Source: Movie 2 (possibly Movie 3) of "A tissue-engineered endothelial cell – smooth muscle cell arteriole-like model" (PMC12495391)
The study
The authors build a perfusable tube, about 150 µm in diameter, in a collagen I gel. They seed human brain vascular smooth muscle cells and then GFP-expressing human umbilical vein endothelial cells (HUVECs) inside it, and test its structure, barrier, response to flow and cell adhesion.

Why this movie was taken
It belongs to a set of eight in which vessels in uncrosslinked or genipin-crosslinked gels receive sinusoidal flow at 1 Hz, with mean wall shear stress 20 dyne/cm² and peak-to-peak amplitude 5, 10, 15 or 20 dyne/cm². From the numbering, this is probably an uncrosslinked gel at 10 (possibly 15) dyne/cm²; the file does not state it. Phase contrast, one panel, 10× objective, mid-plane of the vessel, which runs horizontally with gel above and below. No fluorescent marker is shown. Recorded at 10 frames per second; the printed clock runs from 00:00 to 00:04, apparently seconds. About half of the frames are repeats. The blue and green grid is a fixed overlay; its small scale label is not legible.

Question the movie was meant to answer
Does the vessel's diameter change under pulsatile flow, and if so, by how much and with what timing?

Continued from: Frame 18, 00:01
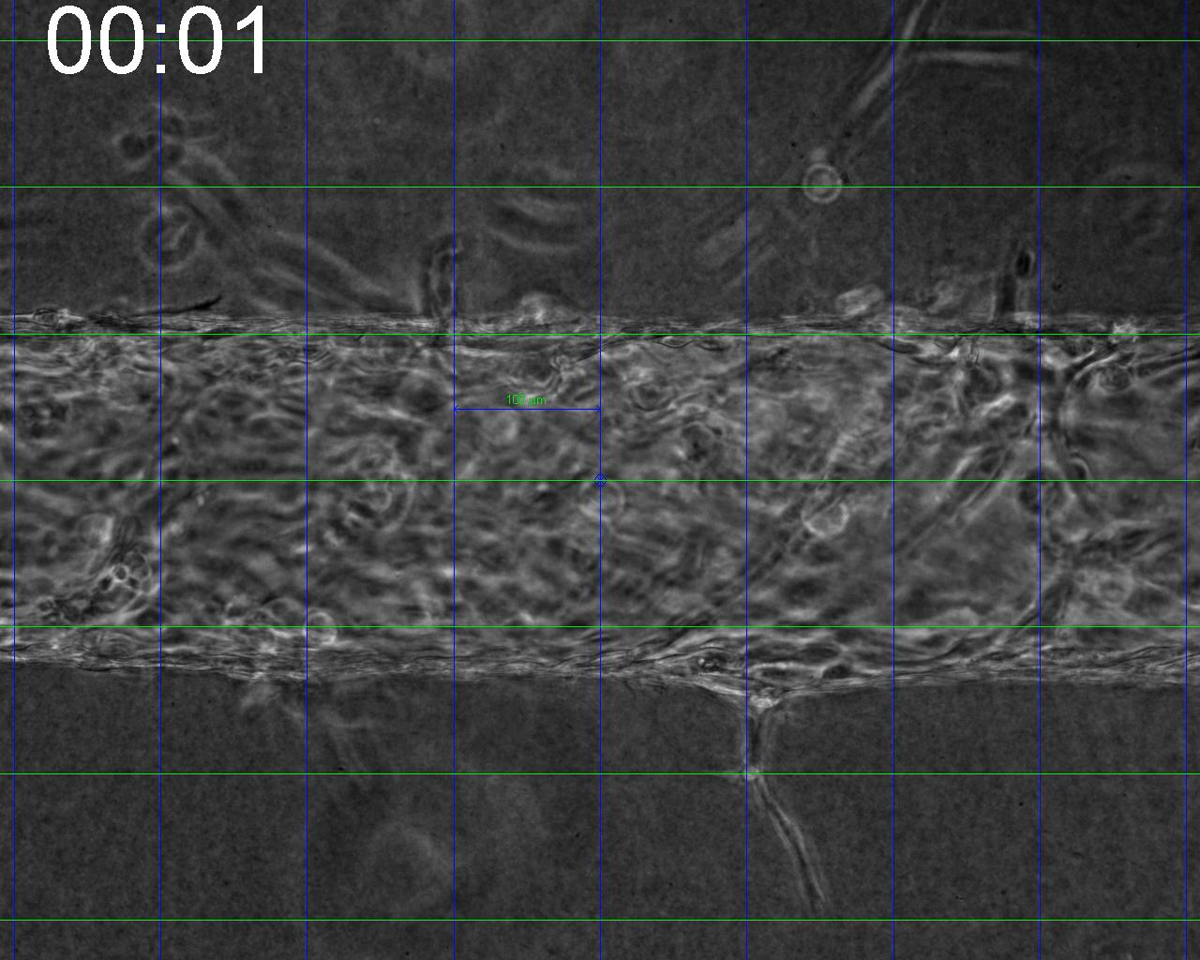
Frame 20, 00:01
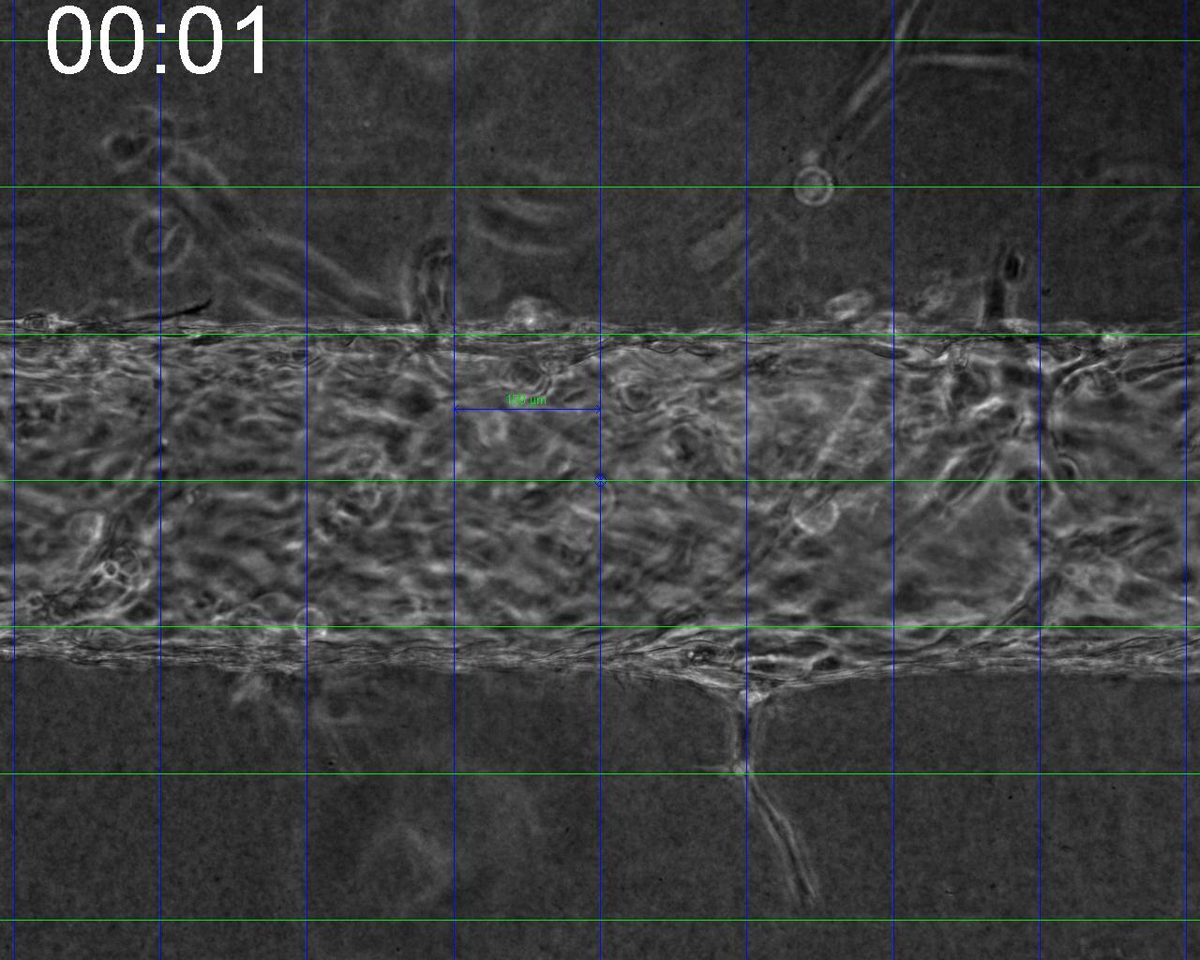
The arteriole continues its second recoil: both walls move steadily inward and narrow the tube by a further 4% or so. The two recoil steps together undo most of the second distension, as expected if collagen and wall release stored strain while luminal pressure falls. Recoil is well advanced before the clock leaves 00:01, consistent with a 1 Hz drive, although lag behind flow remains unresolved.

The lower wall still travels nearly twice as far as the upper, and displacement along the lower branching process fades slightly from base to tip, so the gel below deforms as it moves. The tent becomes more pronounced because the neighbouring wall retracts past its tethered base; new cell traction is not needed.

Vessel and gel cells keep sliding back along the axis. Wall and luminal cells beyond the tent move about a tenth to a third farther than those toward the opposite end. A slight axial strain, under 1%, may therefore accompany the bulk translation, although the difference varies from place to place.

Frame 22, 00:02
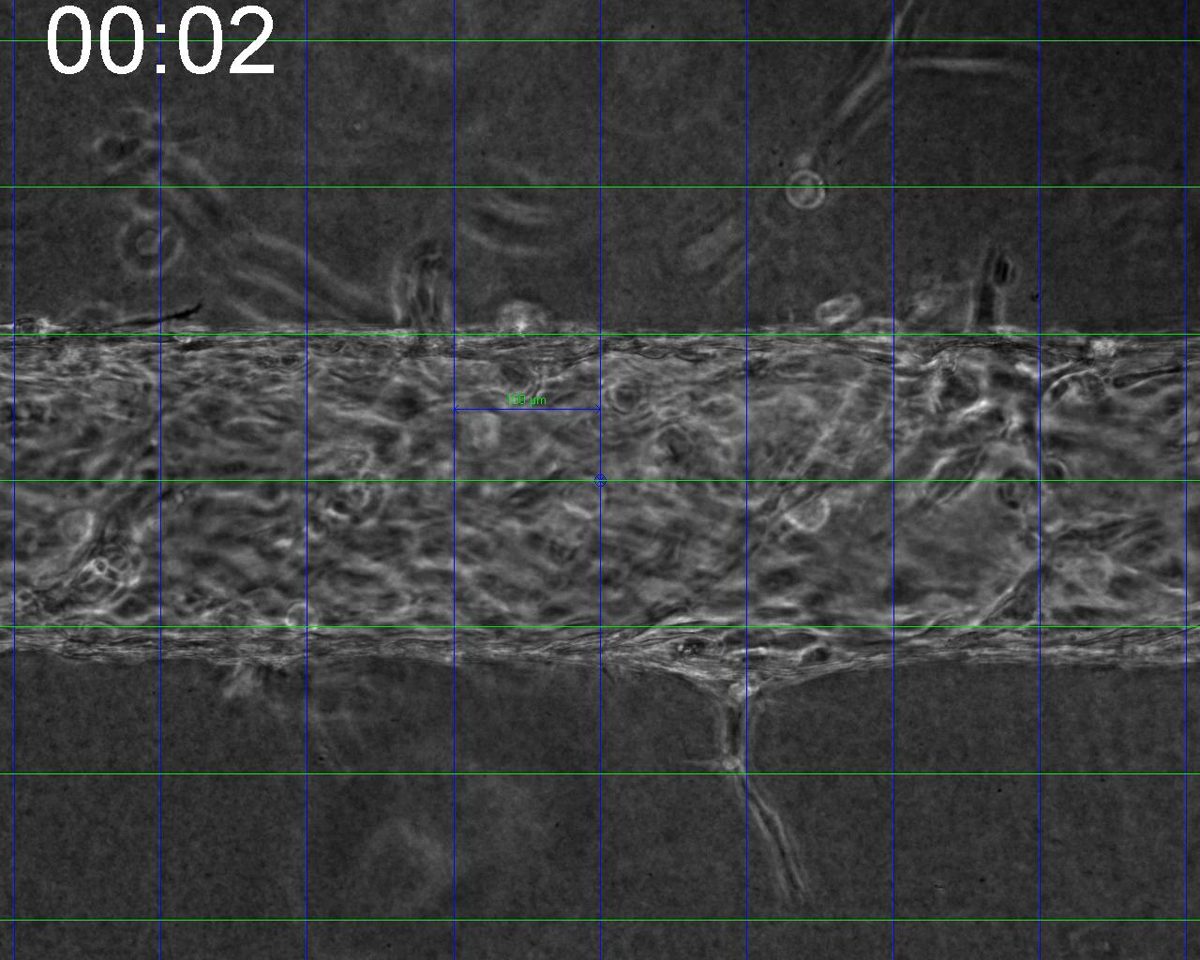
The arteriole is finishing its second recoil as the clock turns to 00:02. Both walls move inward again, narrowing the tube by about 4%, close to the step before. Luminal pressure therefore probably keeps falling up to the trough rather than levelling off long beforehand. Together the three recoil steps undo nearly all of the second distension, so wall and collagen show little residual strain after two cycles. The first recoil likewise ended near a clock change, which supports a period of about one second, though phase relative to flow is still unmeasured.

The lower wall still moves well over one and a half times as far as the upper. Both walls follow the same time course, so their difference looks like a lasting inequality in how the gel yields rather than an intermittent sideways shift. Gel cells above the tube follow their wall less far than it moves, so strain still fades into the collagen.

Vessel and gel keep sliding back along the axis together, and no turnaround is visible yet.

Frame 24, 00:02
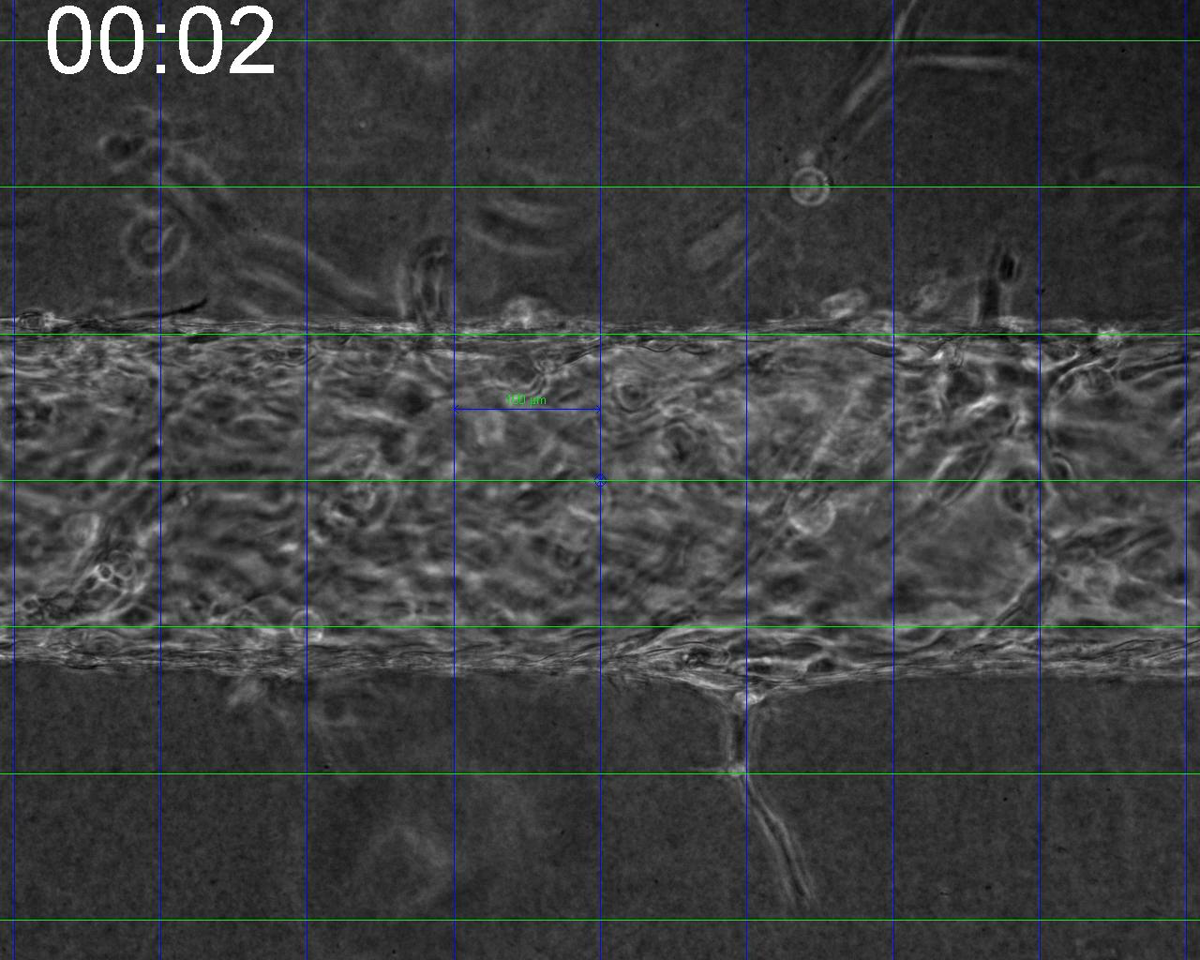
The arteriole has turned from its second trough into a third distension. Both walls move outward and the tube widens by roughly 6%, probably as rising luminal pressure again loads the wall and soft collagen elastically. No further narrowing is seen first, so the previous frame lay near the minimum, although a brief trough between images could be missed. The turnaround again falls just after a clock change, which supports a period close to one second without fixing phase relative to flow.

The lower wall moves nearly twice as far as the upper, so the asymmetry of recoil holds in filling too. Displacement fades along the lower branching process from its base outward, and the tent flattens as the neighbouring wall moves out past its tethered base.

Vessel and gel cells slide very slightly farther back along the axis while the tube is already turning, then forward together by similar amounts. The slide is again coupled to distension but may trail it by a fraction of a tenth of a second. Cell contacts look unchanged, so active relaxation need not be invoked.

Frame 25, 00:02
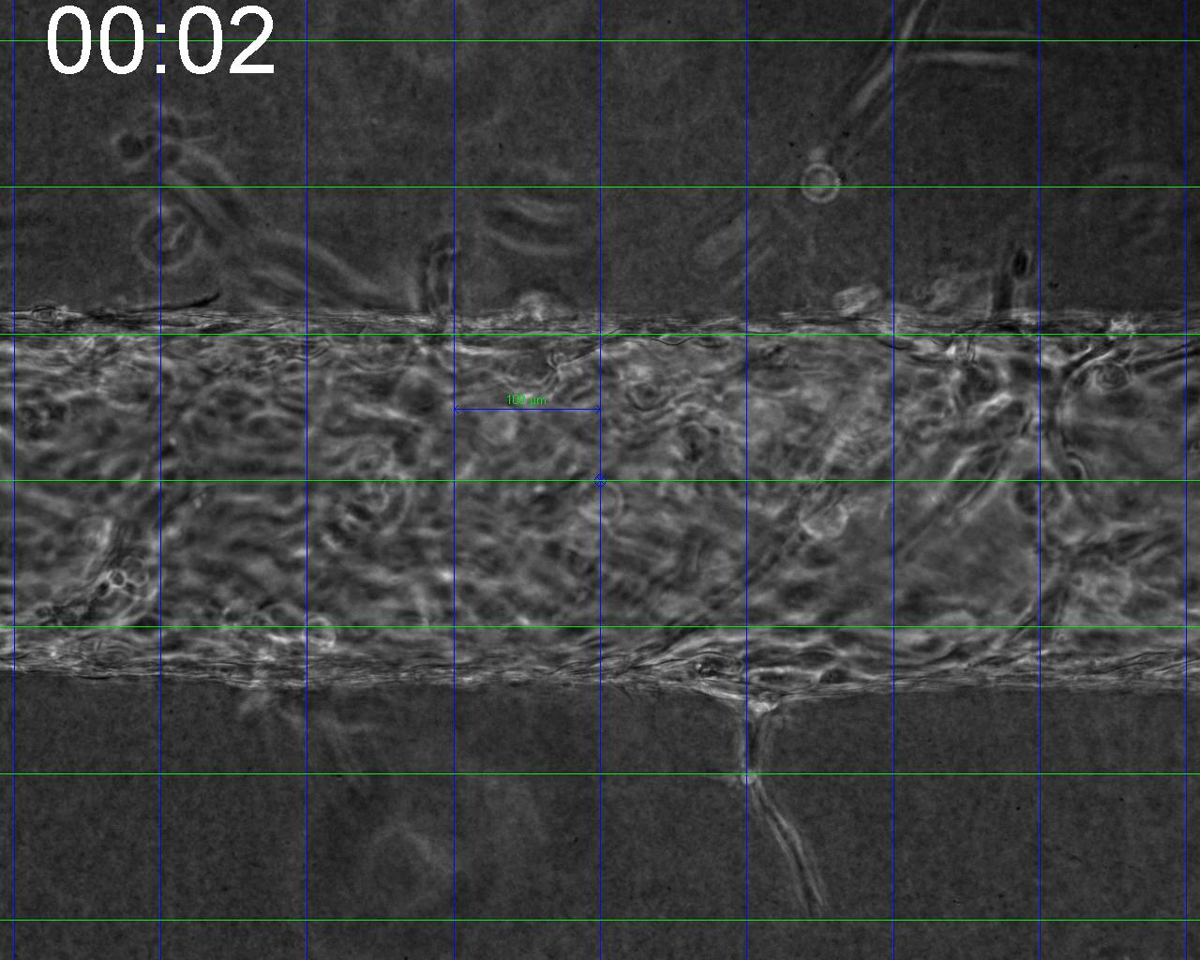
The arteriole keeps filling on its third beat: both walls move outward and the tube widens by about another 5%, probably because luminal pressure is still rising and loading the wall and soft collagen. With the previous step, this brings the third distension to roughly 11–12%, within reach of the earlier beats, so the wall shows no clear stiffening or progressive dilation over three cycles. Whether this is the peak cannot yet be told.

The lower wall again moves about twice as far as the upper. Cells in the gel above follow by less than their wall, and displacement fades along the lower branching process from base to tip, so the collagen on both sides stretches as it yields. The tent flattens slightly as its anchored base lags the neighbouring wall.

Vessel and gel slide forward along the axis together. A rounded cell within the tube's outline travels with them and is not swept away, so it is probably attached to the wall. Active relaxation need not be invoked.

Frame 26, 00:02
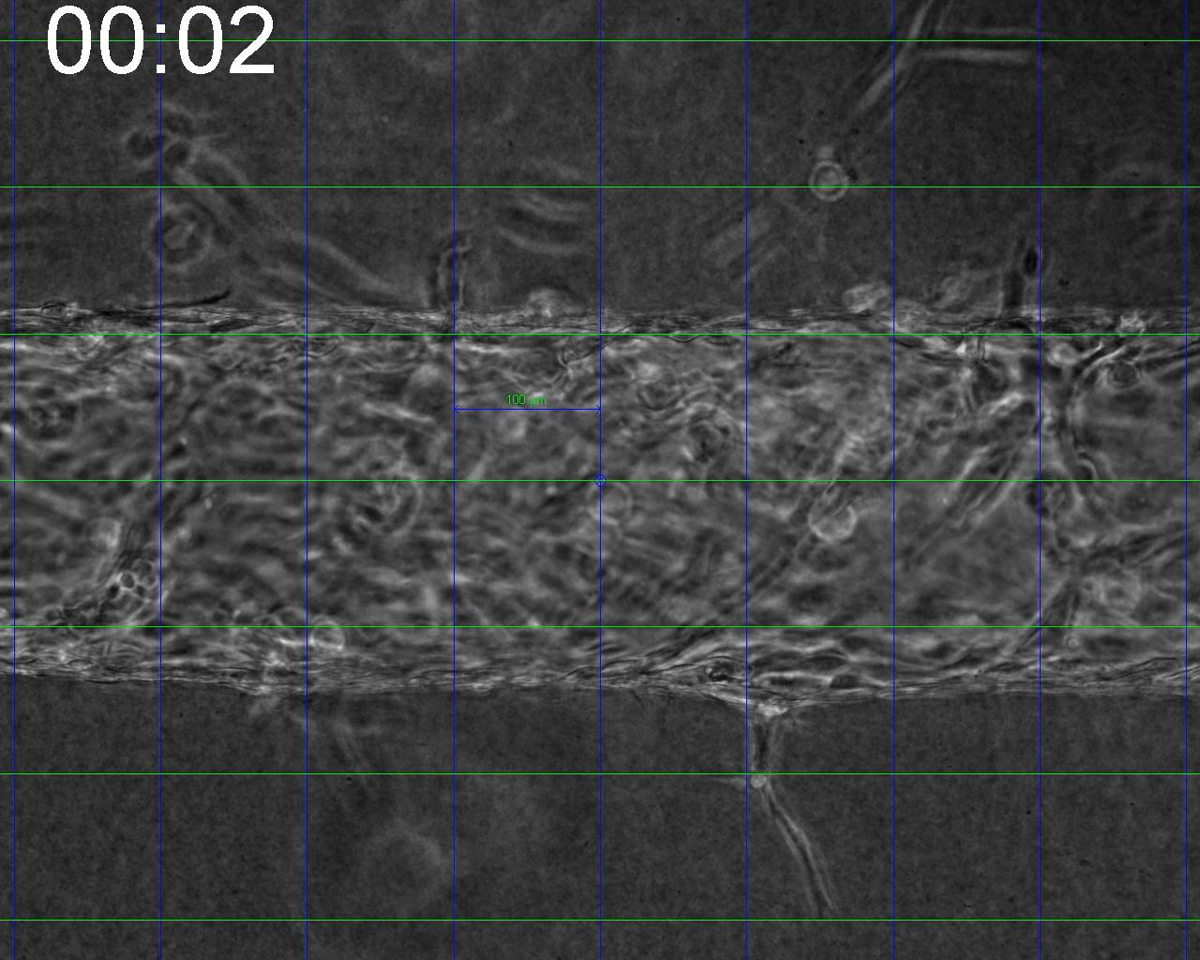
The arteriole is still filling on its third beat, but more slowly. Both walls move outward and the tube widens by only about 2%, after about 5% in the preceding tenth of a second. The tapering suggests that luminal pressure is nearing its maximum, although recoil has not begun. The third distension now totals about 14%, similar to the second once allowance is made for troughs that fall between frames. Similar totals on successive beats argue against progressive dilation or stiffening so far.

The lower wall now moves about three times as far as the upper, so the last part of filling is taken up mainly on the lower side. The lower branching process moves outward almost equally from base to tip, so the gel there shifts with the wall in this step.

Vessel and gel cells slide forward along the axis farther than either wall moves outward, as they did late in the second filling. Cell shapes and contacts hold, consistent with passive elastic loading.

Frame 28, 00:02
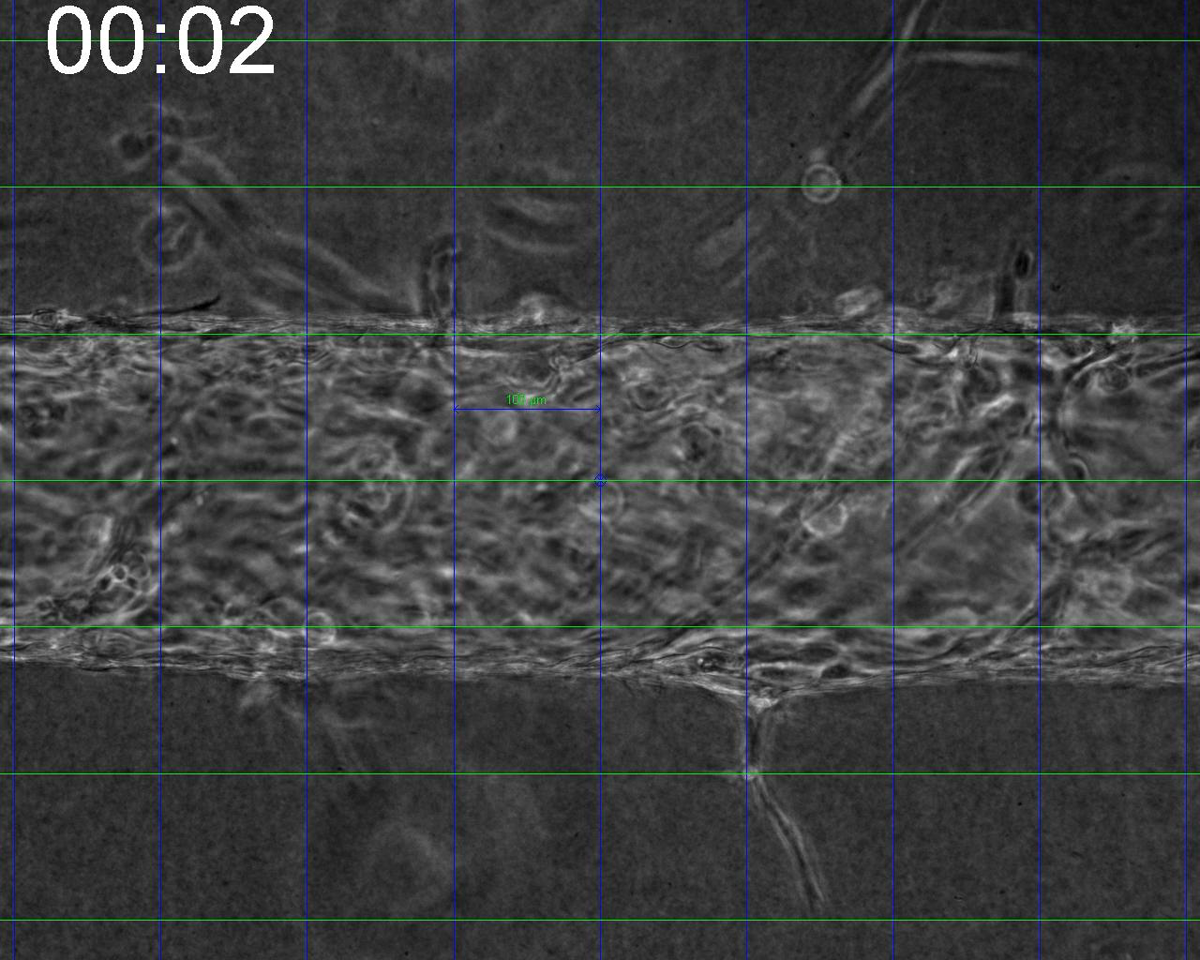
The arteriole has turned from its third distension into recoil. Both walls move inward and the tube narrows by roughly 5%, probably because luminal pressure is falling and the stretched wall and collagen are releasing stored strain. The previous frame therefore lay near the third peak, which makes about 14% a fair estimate for this beat and close to the second. The turn again comes before the clock leaves 00:02, as a 1 Hz drive predicts.

The lower wall travels more than twice as far as the upper, as it did early in the second recoil. The whole lower branching process follows by rather more than half of the wall's movement, with little difference between base and tip, so most of the strain is released in the gel nearest the wall.

The axial slide reverses too. Wall cells toward the two ends of the tube move back by similar amounts, so bulk translation dominates this step. Cell contacts look unchanged.

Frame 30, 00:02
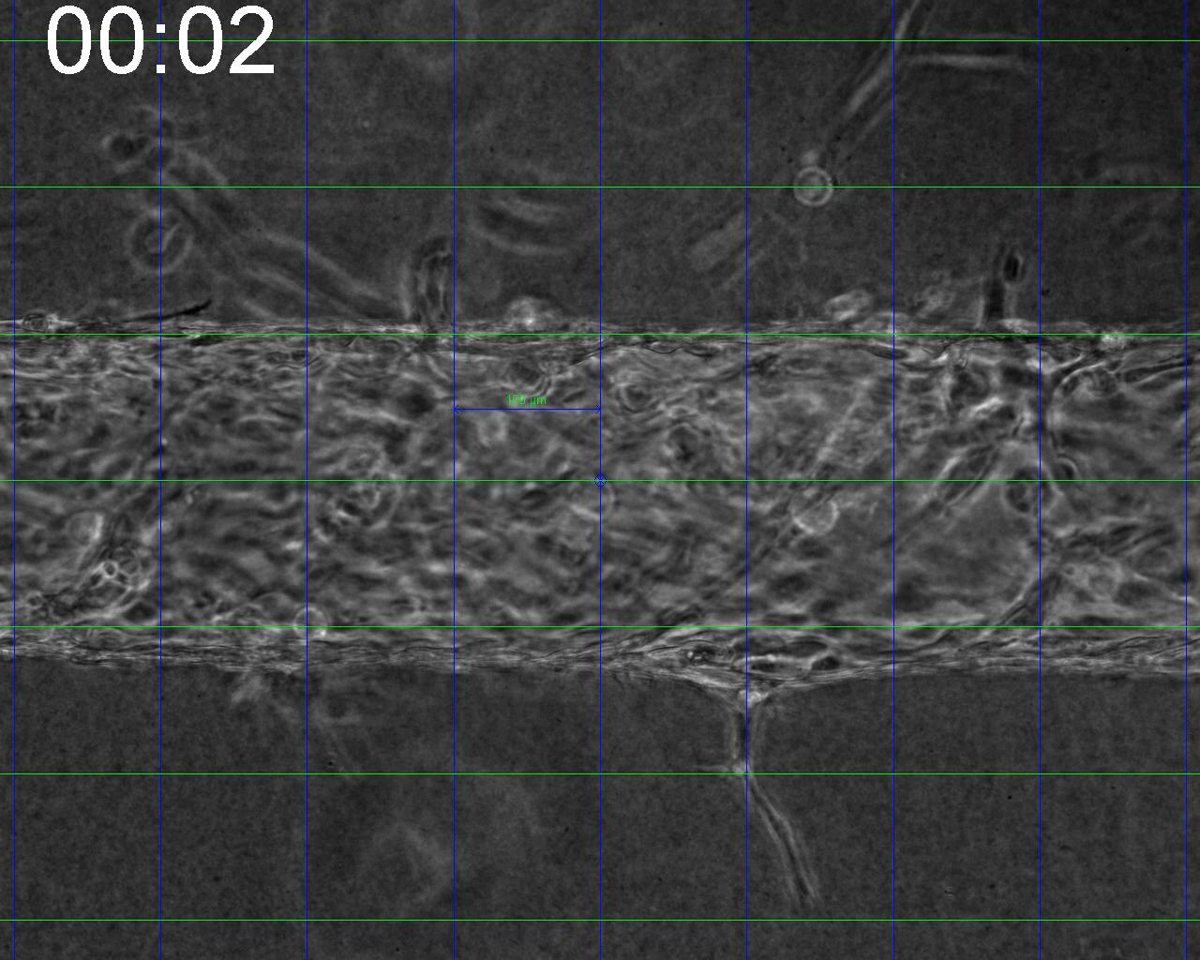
The arteriole continues its third recoil, narrowing by another 4% or so as both walls move inward, probably because luminal pressure is still falling and the stretched wall and collagen are giving back stored strain. Together, the two recoil steps undo roughly two-thirds of the third distension, much as at this stage of the second beat. Over successive beats, the wall and gel therefore show no obvious softening or lasting stretch, although this cycle still has to reach its trough.

The lower wall again travels nearly twice as far as the upper. The tent's base and the lower branching process lag the neighbouring wall, so the tent sharpens again through tethering, with no need for new cell traction.

Vessel and gel cells slide back along the axis, and wall and luminal cells beyond the tent again move about a tenth to a third farther than those toward the opposite end, as in the middle of the second recoil. This repeats the hint of a slight axial strain, under 1%, on top of the translation. The rounded cell within the tube's outline travels with its neighbours in this direction too, strengthening the case that it is attached.

